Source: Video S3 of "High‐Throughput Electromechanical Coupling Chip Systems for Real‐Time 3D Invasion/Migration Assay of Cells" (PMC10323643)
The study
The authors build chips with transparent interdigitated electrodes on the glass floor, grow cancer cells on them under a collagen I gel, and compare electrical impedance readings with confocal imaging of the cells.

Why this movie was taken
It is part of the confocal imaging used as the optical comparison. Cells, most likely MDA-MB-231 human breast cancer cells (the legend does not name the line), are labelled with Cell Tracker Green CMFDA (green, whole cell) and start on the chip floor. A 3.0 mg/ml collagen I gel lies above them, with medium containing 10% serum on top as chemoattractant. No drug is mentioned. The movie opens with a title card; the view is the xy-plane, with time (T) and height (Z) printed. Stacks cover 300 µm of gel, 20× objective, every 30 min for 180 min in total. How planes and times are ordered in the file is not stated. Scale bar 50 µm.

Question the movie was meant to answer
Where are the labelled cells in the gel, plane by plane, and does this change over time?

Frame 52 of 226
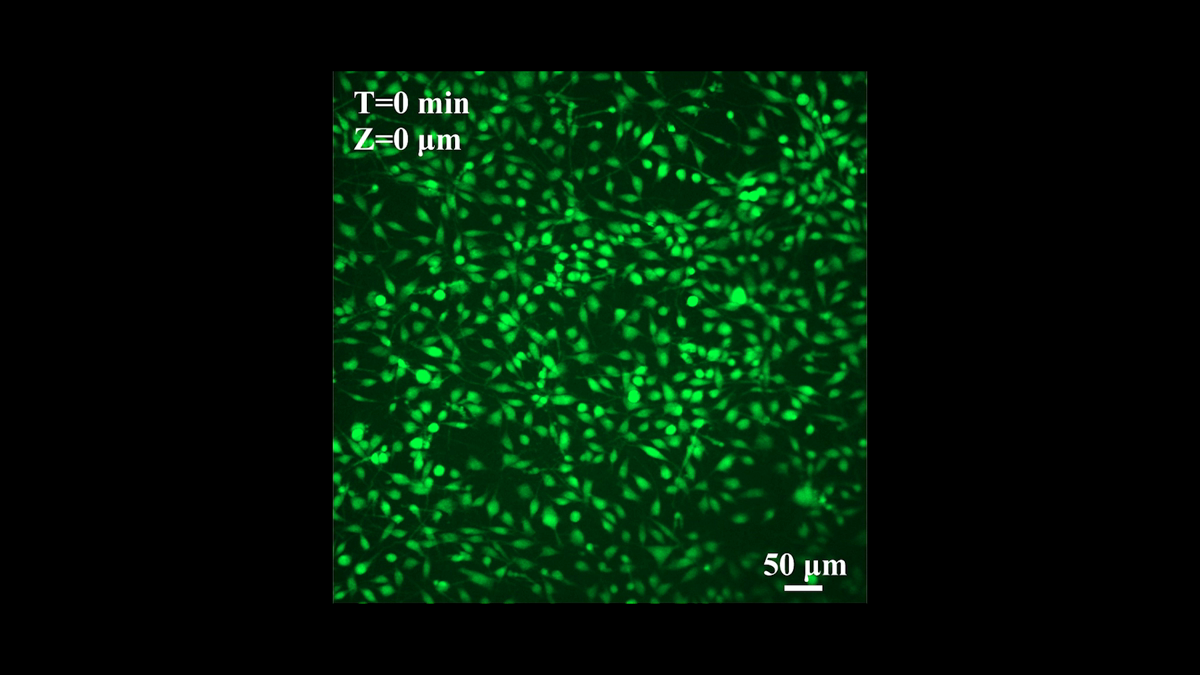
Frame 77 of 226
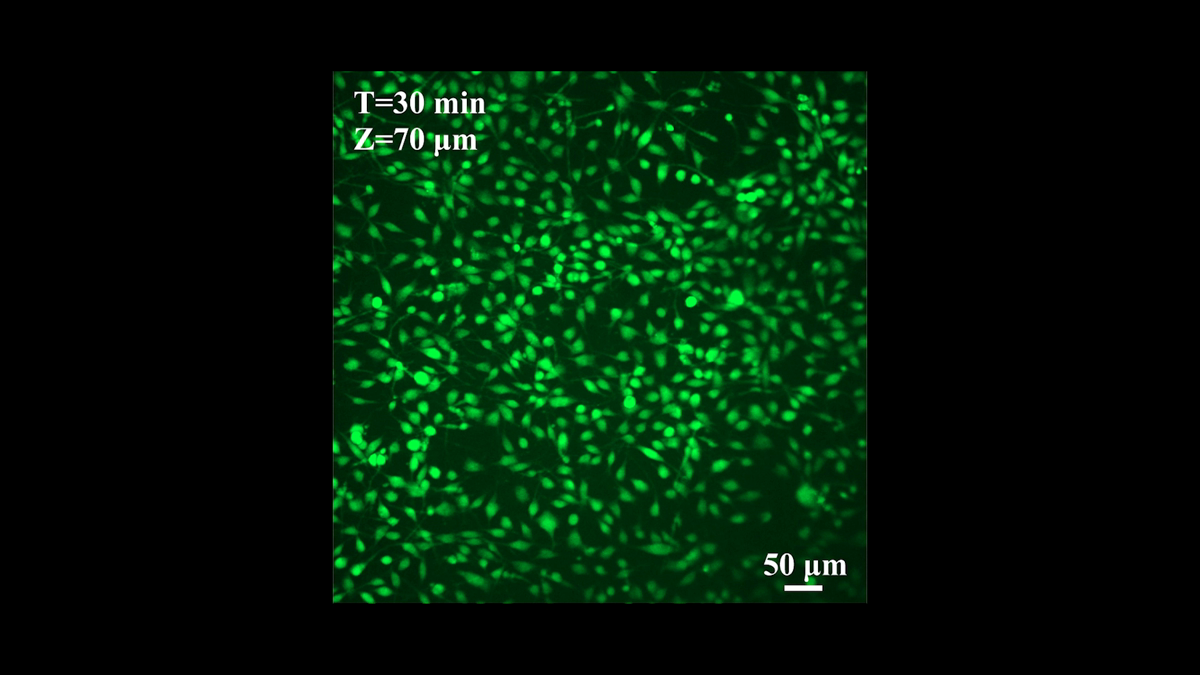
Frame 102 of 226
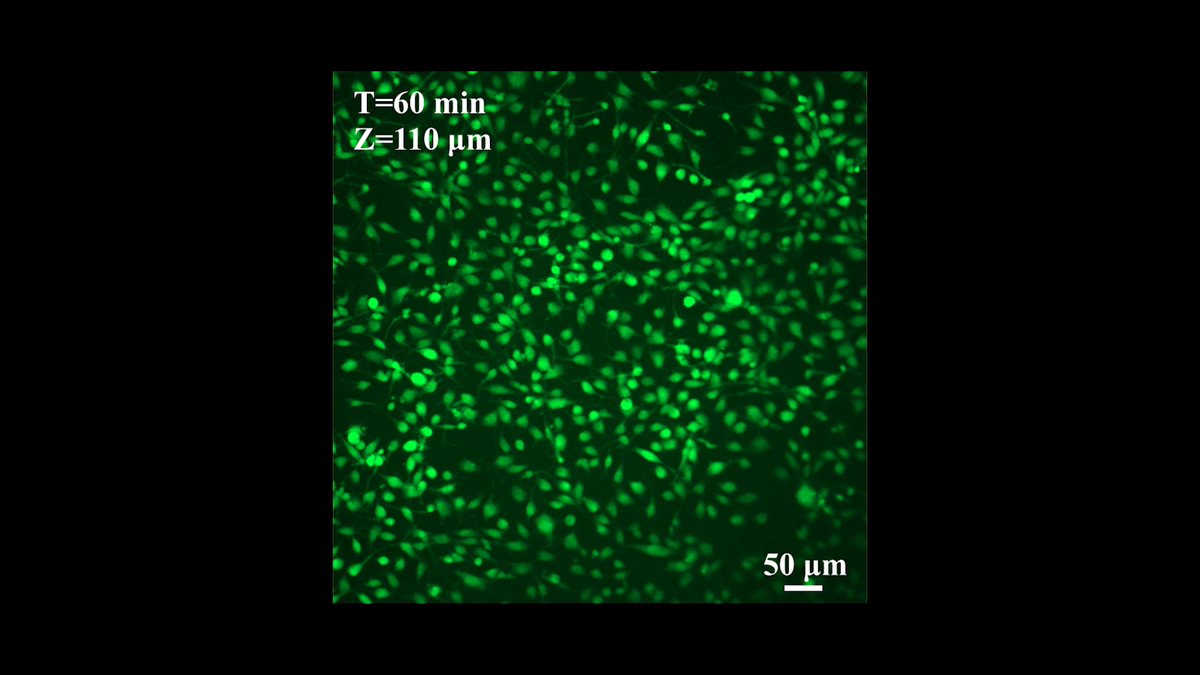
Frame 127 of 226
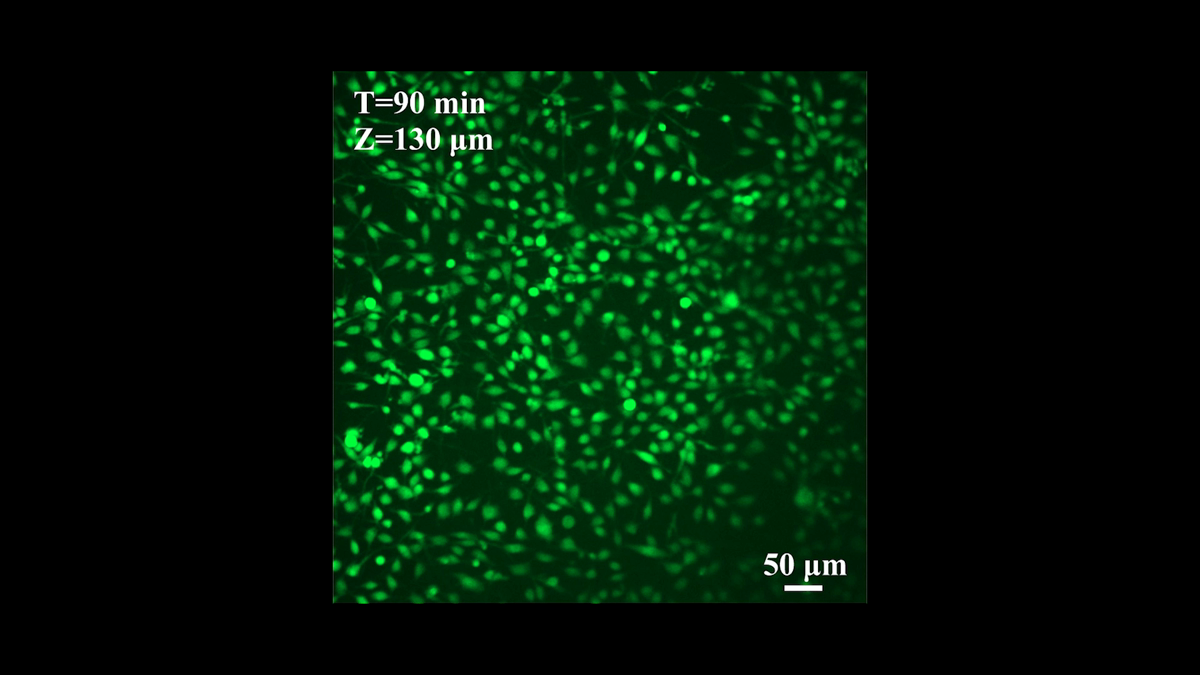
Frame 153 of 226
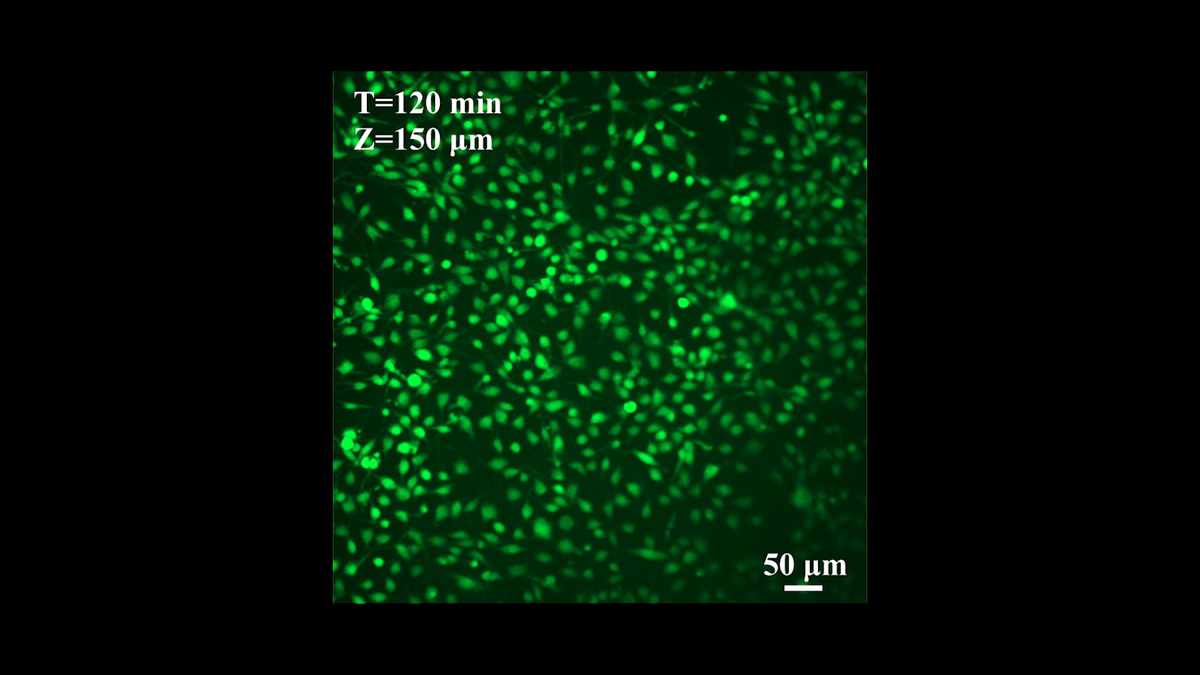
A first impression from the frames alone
The printed height rises 180 µm while the cells keep the same map of neighbours. Seen: the same spindles, rounded cells, star-like cluster and gaps can be matched from the plane labelled 0 µm to the plane labelled 180 µm. Residual motion is only a few µm per step, and no cell visibly runs ahead. Established: single mesenchymal cells in collagen usually move tens of µm per hour at most and exchange neighbours. Inference: the layer, probably with the gel, was lifted or the height reference moved. This would undercut 'collective migration' as the cause. It also matters for the chip, because loss of contact with the electrodes would change impedance without invasion.

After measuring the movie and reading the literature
Cancer cells rise together as one sheet
In one movie of breast cancer cells said to be invading a collagen gel, most of the cells that could be followed keep the same layout and neighbours while the recorded height of the layer rises 180 µm in three hours, which looks more like a displaced sheet than cells crawling one by one, although the cause is untested.

What decides the cause is missing: nothing marks the gel or the glass, and there is no cell-free or actomyosin-inhibited movie. The observation can be judged; the mechanism cannot.

The movie, offered as collective migration into collagen, is seven still images of one field, one chosen plane per half hour, with printed height climbing from 0 to 180 µm. Most cells that can be matched keep their layout. At the measured sideways shift of 18.5 µm, 65% of starting cells have a final cell within 8 µm, against 24-27% at wrong offsets; 35% have none. Tracking chained 466 of 486 cells with 4 µm median residual and 89% of neighbours kept, but its threshold was lenient and its windows short. Of 185 elongated cells, 65% keep their in-plane direction within 20°, against 24% by chance. The map is not frozen: correlation falls to 0.52, only 49% of tracked patches beat the null, and residuals are largely individual.

Video S2 shows the layer as one band at heights close to the printed ones. It is probably the same data set, so no independent repeat; matching fields failed. At 180 min only one speck is rendered below the layer, though the rendering may hide dim cells. The speck stays at the floor from 60 min while the layer rises. If fixed to glass, it argues against a drifting height reference. It is one unidentified, shrinking object at the edge of the volume, and sideways motion of the layer in S2 is too uneven (22, 13 and 2 px) to strengthen the case.

The paper plots this rise and fits it exponentially; cells lie near one line in its insets at four concentrations. I found no neighbour analysis or fiducial in what I read; Figs S7 and S9 were read only as legends. The first step, 140 µm/h, exceeds 12-18 µm/h reported elsewhere for elongated cells of this line in thinner collagen. Softer gels rise further.

I favour displacement of the sheet, perhaps with its gel, at about 50%. Paclitaxel and an MMP inhibitor reduce the rise, and the gel is described as covalently anchored; both speak against purely physical lifting. Reference drift (25%) and real synchronised migration (20%) remain open. The nearest independent case I opened, MDCK sheets moving under a collagen overlay (PMC4149355), is horizontal and epithelial. What is new is the measured order retention during the recorded rise, not a mechanism. Whether impedance reports lost contact rather than invasion is an inference.

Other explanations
1) Height reference (stage or focus) drifted, about 25%. For: one smooth exponential relaxation, whole field parallel, no fiducial. Against: one floor speck (n=1) does not rise; plotted rise depends on collagen (about 240 µm at 2.5 mg/ml, 40 at 4.0), paclitaxel, GM6001; impedance follows plotted height.
2) Synchronised upward migration, the authors' reading, about 20%. For: drug and MMP dependence, serum above, small individual movements. Against: little rearrangement, cells remain flat in xy, no laggards rendered at 180 min, initial speed roughly tenfold one published value. An order-preserving migration is not excluded by a neighbour map.
3) Same image relabelled or editing fault, about 5%. Against: progressive residual motion and shape change; S2 band at changing heights.
4) Out-of-focus light from a static layer: rejected as main cause; S2 shows one moving band.

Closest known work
Nearest: PMC10323643 (opened), the source: same rise, called migration; it does not test neighbour order or gel displacement in what I read.
Nearest independent: PMC4149355 (opened, passages): a collagen overlay makes MDCK sheets fold and move together, but horizontally, epithelial, and not on glass. Shared: a sheet moving coherently under an overlay.
PMC13345270 (opened, passages): speed comparison only; embedded cells, thinner collagen, CXCL12.
PMC6853323 (opened, passages): confined, often back-tracking MDA-MB-231 motion; no speed number retrieved.
PMC11285874 (abstract only): convection against migration in aggregates.
Left as new: the measured neighbour and orientation retention over a 180 µm recorded rise in this assay. Searches 24, 25, 27-30, 34-36 found no paper on lift as its confound; the search covers openly licensed titles and abstracts only.

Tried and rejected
Apparent double layers in Video S2 at T=30 and 60 are cross-fades between time points; faint objects at 90-150 min may include cross-fade remnants, so stragglers were judged at 180 min only. Layer thickness and axially tall cells were not used: perspective, dissolve, rendering and axial blur confound them. Matching S2 to S3 failed in all eight orientations (best peak 0.108). Patch correlation discriminated weakly (49%). First orientation analysis gave undefined values and was redone. Sideways shift cannot separate stage drift from slip.

